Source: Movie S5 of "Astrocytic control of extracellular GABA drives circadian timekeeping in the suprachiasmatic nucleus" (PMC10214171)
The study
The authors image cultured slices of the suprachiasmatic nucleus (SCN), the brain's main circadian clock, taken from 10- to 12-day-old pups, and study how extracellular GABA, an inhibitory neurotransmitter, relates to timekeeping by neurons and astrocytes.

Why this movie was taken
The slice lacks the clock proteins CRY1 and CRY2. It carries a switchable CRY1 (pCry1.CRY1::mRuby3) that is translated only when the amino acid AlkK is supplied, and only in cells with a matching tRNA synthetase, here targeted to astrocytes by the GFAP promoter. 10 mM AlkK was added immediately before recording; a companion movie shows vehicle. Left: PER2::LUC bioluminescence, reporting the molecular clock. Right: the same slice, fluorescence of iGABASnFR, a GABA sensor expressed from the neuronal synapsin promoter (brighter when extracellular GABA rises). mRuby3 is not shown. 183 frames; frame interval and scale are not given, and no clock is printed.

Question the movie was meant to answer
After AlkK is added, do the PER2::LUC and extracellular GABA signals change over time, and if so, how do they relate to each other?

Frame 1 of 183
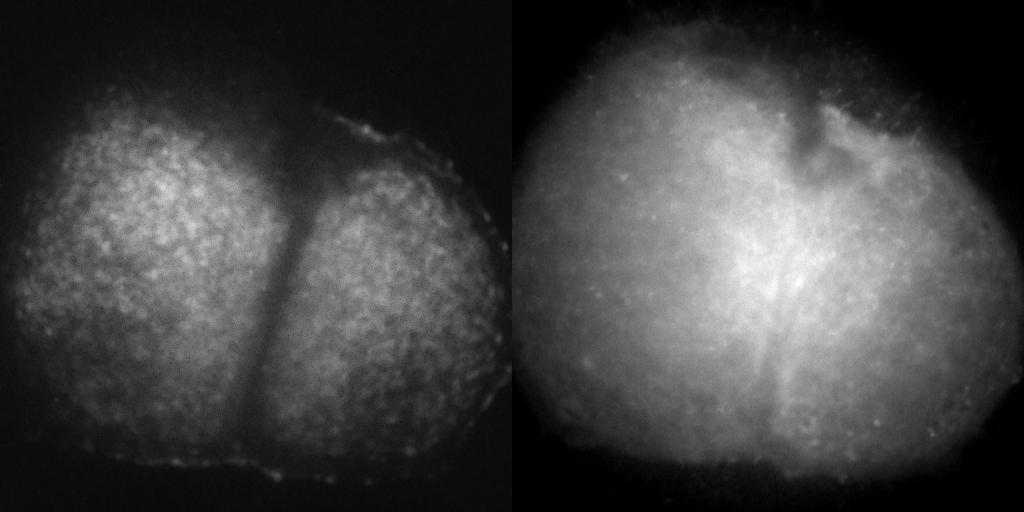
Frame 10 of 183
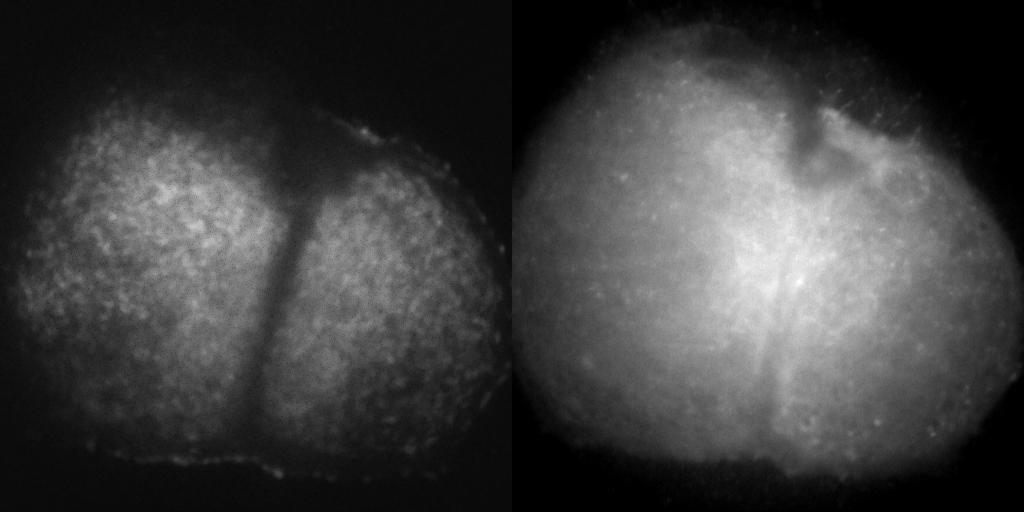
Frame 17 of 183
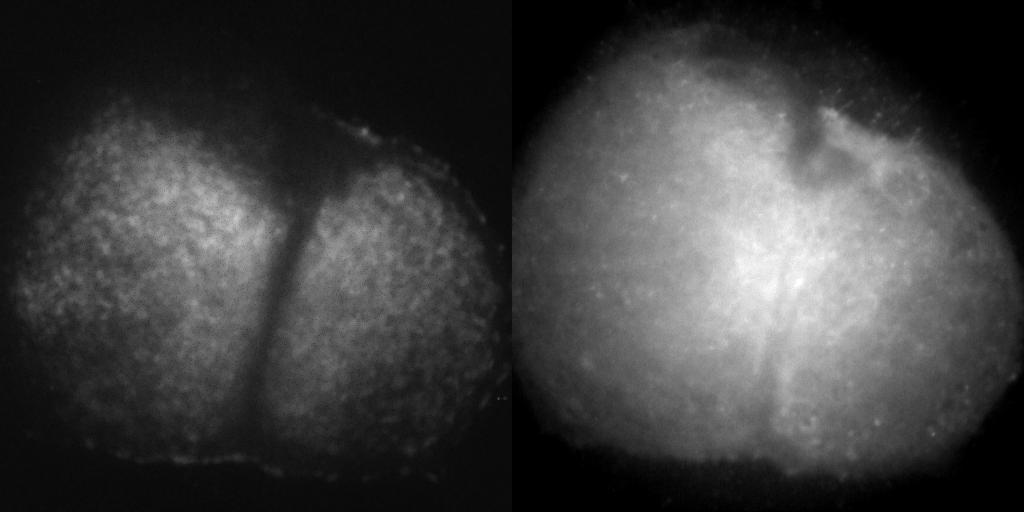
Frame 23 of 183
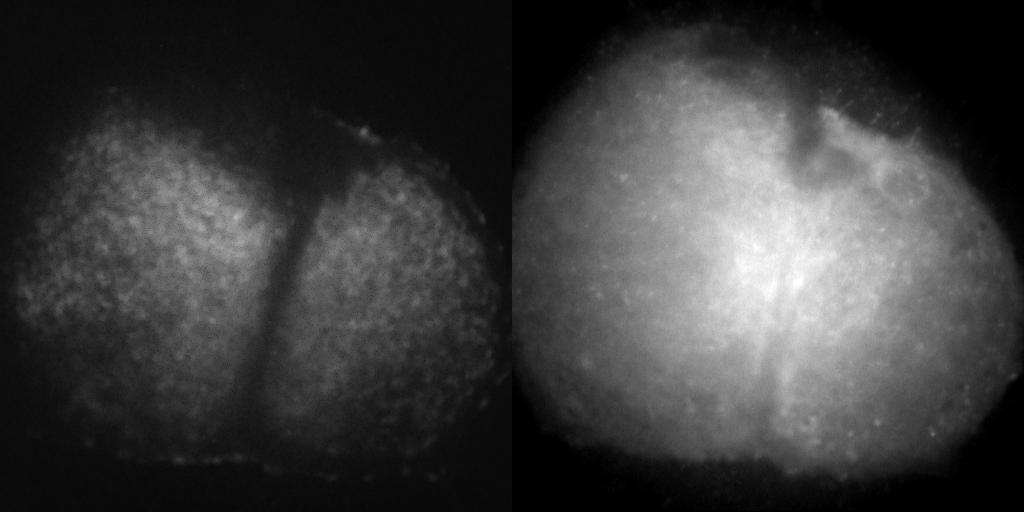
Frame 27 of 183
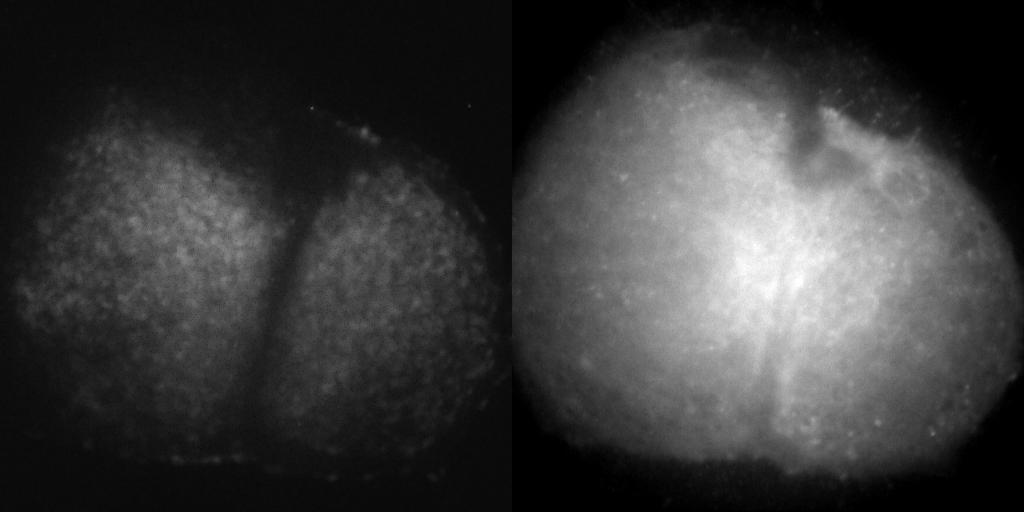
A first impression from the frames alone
The regional order of PER2 decline reverses between the first fall and later falls. Frames: after AlkK, lateral and ventrolateral cells lose PER2 first while left dorsomedial cells hold until about frame 20. From frame 68 onward the dorsal and dorsomedial cells turn first and lateral cells lag, and this recurs around frames 123-135. Inference: the first order may reflect where CRY1 builds up or where astrocytic signals act soonest, while later order is set by the coupled network. The steady-state wave would then be a network property and not a copy of the induction pattern.

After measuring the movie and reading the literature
First clock drop is near-simultaneous, not reversed
In one brain slice whose clock protein CRY1 was switched on in astrocytes, all 117 measured tissue patches had their steepest first drop in PER2 within about an hour of each other, and an extra early loss of signal, weakest beside the midline, made that drop look as if it ran opposite to the later dorsomedial-first drops.

The limits come first. This is one slice, filmed only after AlkK was added, with CRY1 itself not shown. What causes the regional difference cannot be tested here.

A slice without CRY1 and CRY2 has no working clock. Making CRY1 translatable in astrocytes starts a rhythm of about 28 h. The first reader saw lateral and ventrolateral tissue lose PER2 first, and dorsomedial tissue lead later falls.

Both parts exist. Early on, 30 of 36 blocks flanking the midline lose less signal than the slice median, against 28 of 81 elsewhere. Dorsomedial boxes lose 0.06-0.12 log units between 1.5 and 6 h, lateral and ventrolateral boxes 0.21-0.31. The hold is medial and not dorsal, and the right lateral half-fall is no earlier than the right dorsomedial one. Later, dorsomedial tissue falls 1-3 h ahead in cycles two and three, and the two maps agree (rho 0.81).

A reversed wave is not supported. The steepest first fall, at about 13 h, lies within 1 h of the median in 117 of 117 blocks; in falls two and three this holds for 61 and 86. The measurement can see a wave: implanted forward or reversed lags of later size were recovered, and none implanted gave almost none. Zero lag plus the measured early loss reproduces the observed half-fall map (rho 0.86), better than any implanted wave, although this check is partly circular. The negative half-fall correlations (-0.23, -0.40) therefore most likely come from the early loss.

Several measurements restrain the story. First-to-later lag correlations are positive but weak on the left (0.12, 0.15; right 0.50, 0.48). Troughs and mid-rises do not tighten in cycle one. Wild-type falls spread only 0.54-0.57 h, close to the first AlkK fall and less than the later ones. So the later cycles are dorsomedial-first, but a return to a normal wave is not shown.

The reader's broader idea, that the network and not the induction pattern sets the later order, is compatible but untested here. For neuronal CRY1, limited dispersal in cycle one and later organisation are published (Maywood 2018). The idea that the first order maps CRY1 build-up has no support: mRuby3 is absent, and the GABA maps do not match the early loss.

The early loss is absent from the one vehicle slice (0 of 75 blocks against 91 of 117), yet the paper's traces show a transient at AlkK addition. AlkK on CRY-null slices without the synthetase, imaged from before addition, would decide between CRY1 and an addition effect. The paper reports no regional order.

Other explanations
(a) First order maps where CRY1 accumulates or where astrocytes act soonest (the reader): 0.15. For: early loss absent from 75 of 75 vehicle blocks. Against: the steep fall is near-simultaneous; GABA dip and rise maps do not match the early loss (rho 0.08, 0.02). Fig. 5A, one different fixed slice, shows BFP brightest at the dorsal midline notch, which by itself would predict early loss there, not a hold; it has no time course.
(b) True opposite-running wave: 0.03. For: half-fall vs fall 3 -0.40; early loss vs fall 2 lag -0.44 on the right, but -0.02 on the left. Against: a reversed implant would have been recovered and was not seen.
(c) Optical artefact: 0.05. Against: offset-insensitive, small drift, no saturation. Not excluded fully: texture contrast rises ~18-38% in two lateral boxes and ~12% in the dorsomedial box by frame 20.
(d) Addition transient (medium, AlkK) as the source of the early loss, without regional CRY1 action: compatible with the explanation above; PMT traces show a rise and decay at AlkK addition; vehicle S4 shows no comparable loss.
(e) A pre-existing dorsomedial cycle: back-extrapolated peak 8-11 dorsomedially vs 9-15 elsewhere, overlapping; untestable here.

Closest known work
Nearest: PMC6310849 (Maywood 2018; passages opened). AlkK-switched CRY1 in NEURONS of CRY-null SCN: legend of Fig. 2D reports limited phase dispersal in cycle 1, progressive dispersal afterwards, and wild-type-like dorso-ventral order by cycle 4. Same: tight first cycle, wider later. Differs: astrocytic CRY1 here; steepest fall at ~13 h against a decline evident over 6 h; here only the falling phase widens. Left as new: the medial hold against early PER2 loss, and the near-simultaneous steep first fall with astrocytic CRY1, in one slice.
PMC11731042 (passages opened): neuronal/PER2 waves run dorsomedial to ventrolateral, astrocytic and GABA rhythms are phase-uniform; makes a uniform astrocytic start plausible.
PMC9295834 (passages opened): slow Cre-based astrocytic initiation; no first-cycle regional order in passages read.
PMC3510091 (passages opened): after TTX washout lateral cells recover before or phase-lead medial cells; other perturbation.
PMC9407638, PMC4159586, PMC7617102 (no match): opened, no regional start-up order in passages read.

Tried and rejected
Reversed wave: rejected, a reversed implant of fall-2 size would have been recovered. 'The network settles into the normal wave': withdrawn, because wild-type falls spread 0.54-0.57 h, less than the later AlkK falls, and troughs and rises do not widen clearly. 'Normal dorsomedial-first order already in the first steep fall': withdrawn for the left nucleus (rho 0.12, 0.15). Local GABA as cause: no spatial match; GABA has shared step-like jumps. Offset, drift, saturation: do not give the pattern. S4 first frame is anomalously bright; starting at frame 3 or 5 gave the same result.

